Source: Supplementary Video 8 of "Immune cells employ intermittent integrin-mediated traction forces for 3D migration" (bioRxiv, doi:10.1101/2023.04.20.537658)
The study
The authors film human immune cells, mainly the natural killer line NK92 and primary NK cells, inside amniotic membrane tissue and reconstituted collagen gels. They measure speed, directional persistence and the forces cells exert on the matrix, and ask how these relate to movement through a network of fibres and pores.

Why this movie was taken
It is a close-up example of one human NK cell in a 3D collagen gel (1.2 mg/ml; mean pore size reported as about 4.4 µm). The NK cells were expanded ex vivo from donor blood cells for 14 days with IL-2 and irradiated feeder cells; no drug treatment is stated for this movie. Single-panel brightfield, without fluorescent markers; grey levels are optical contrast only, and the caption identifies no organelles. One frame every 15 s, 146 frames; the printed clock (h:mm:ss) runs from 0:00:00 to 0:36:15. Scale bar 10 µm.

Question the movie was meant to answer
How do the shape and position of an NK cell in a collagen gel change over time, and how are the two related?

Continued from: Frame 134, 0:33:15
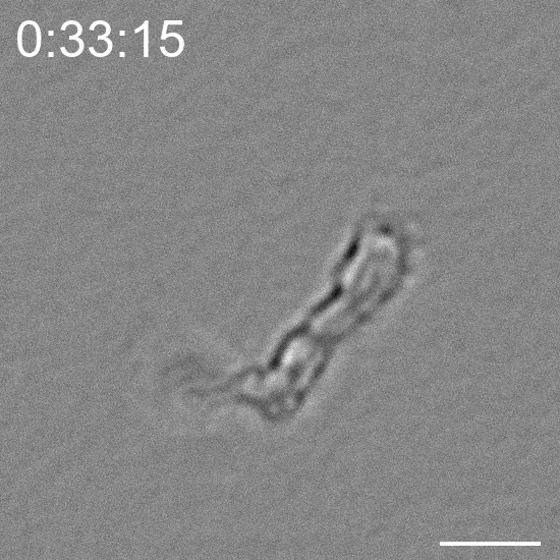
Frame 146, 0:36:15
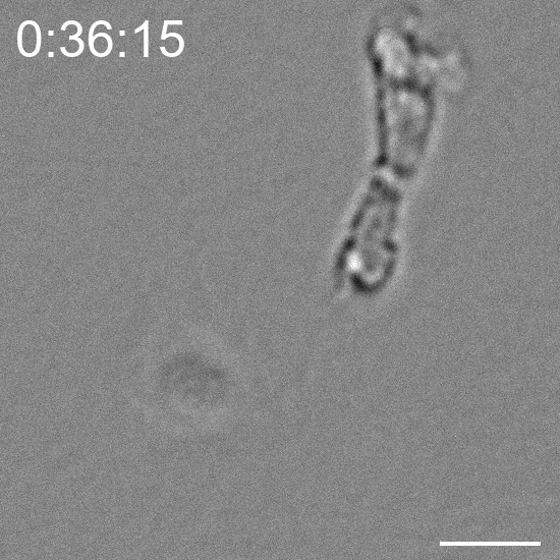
The NK cell turns its last step into sustained migration: its body travels about 18 µm in 3 min, its longest run so far. Until 0:34:45 the front gains only 5 to 7 µm as it swings and splays, while the tail sheds its last strands. The front then forks by 0:35:15. The forward arm wins and the side arm shrinks to ruffles, so competition persists but no longer reverses the cell. From 0:34:45 the front gains roughly 16 µm and the rear about 10 µm.

Actin assembly probably opens the path while contraction at the rounding rear drives the contents forward. By 0:36:15 the cell is about 28 µm long, with a waist of about 2 µm. The cell narrows at more than one place on its route: a neck stays within about 2 µm from 0:33:45 to 0:34:45 while the cell slides through, and from 0:35:30 another lies within 3 to 4 µm of the former fork. This suggests fibre-bound pores, though contractile rings remain possible. Elongation along one maintained axis thus accompanies fast displacement, whereas opposing protrusions earlier did not. The round shadow at the old site repeats the cell's own average image in reversed contrast, so it is most likely a background-subtraction residue, not matrix or debris; stationary fibres would be removed in the same way.

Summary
This NK cell moves by opening fronts, probably actin-driven, filling one with its granular contents and drawing in its rear, probably by myosin contraction. It starts compact, about 10 µm across (0:00:00). Until about 0:20, fronts on different flanks compete and are withdrawn, with small steps that are mostly undone (0:11:15–0:13:30), so the cell stays within about 5 µm of its start. A stronger step stretches it to about 18 µm (0:22:15) and carries it about 10 µm away, but its rear becomes the new front and it returns to within 3 µm (0:24:30). After more contests it is again compact at 0:28:00, about 4 µm from its origin. From 0:31:30 one side wins. The cell lengthens to 23 µm by 0:33:15, then travels about 18 µm in 3 min, ending about 28 µm long with a narrow waist, roughly 32 µm from its start. This fits a cell held in the mesh until it clears a small constriction after 0:31, as the authors' caption also reads it. Mean pore size is under half the resting cell's width, so squeezing is expected. Nucleus, actin and myosin were not resolved, and the shadow left at the old site, a reversed copy of the cell's average image, points to background subtraction, which would also hide stationary fibres.

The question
Partly answered. The cell alternates between a compact, probing state that stays nearly in place (0:00:00–0:20:00, 0:26:00–0:30:30) and an elongated, polarised state that travels (0:21:45–0:22:15, 0:32:15–0:36:15). Its outline centre shifts at about 2 µm/min (median) in the first 20 min and 3.5 to 8.5 µm/min in the last run. Longer shapes go with faster shifts over the whole movie (rank correlation about 0.4 between separate minutes), but not before 0:31 (about 0.1), so the final run carries the relation. Lasting displacement comes mainly when one axis is kept and the rear follows. Elongation alone is not enough: opposing fronts stretched the cell to about 18 µm at 0:30:30 with almost no net movement since 0:28:00. Nor is it required: the cell moved back about 8 µm while shortening (0:22:45–0:24:30). No fixed order appears: contents moved while the cell was extended and the rear was drawn in later at 0:11:45–0:13:30, whereas length and displacement rose together in the final run. One cell with one long run, seen in projection, shows association, not cause or typical behaviour.

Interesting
1. Fronts seem to compete: one often shrinks as another grows (0:30:30–0:31:30). In neutrophils, protrusion raises membrane tension, which inhibits actin assembly elsewhere (PMC4900667), and stretching weakens competing fronts (PMC10150694); the same here is a guess, moderate confidence. Image F-actin and membrane tension, and locally activate Rac on one flank to see whether others retract.

2. The cell narrows at successive places that move little while it passes: a notch (0:31:45–0:32:45), a neck farther on (0:33:45–0:34:45) and one near the last fork (0:35:30–0:36:15). These could mark fibre-bound pores, or contractile rings; moderate confidence in pores. Label collagen, nucleus and myosin, vary pore size and inhibit myosin.

3. The rear became the front where strands trailed (0:22:15–0:23:30). Tethers might preserve a path for reversal; low confidence, since new protrusions look similar. Track membrane and integrins in 3D, and cut the strands by laser.

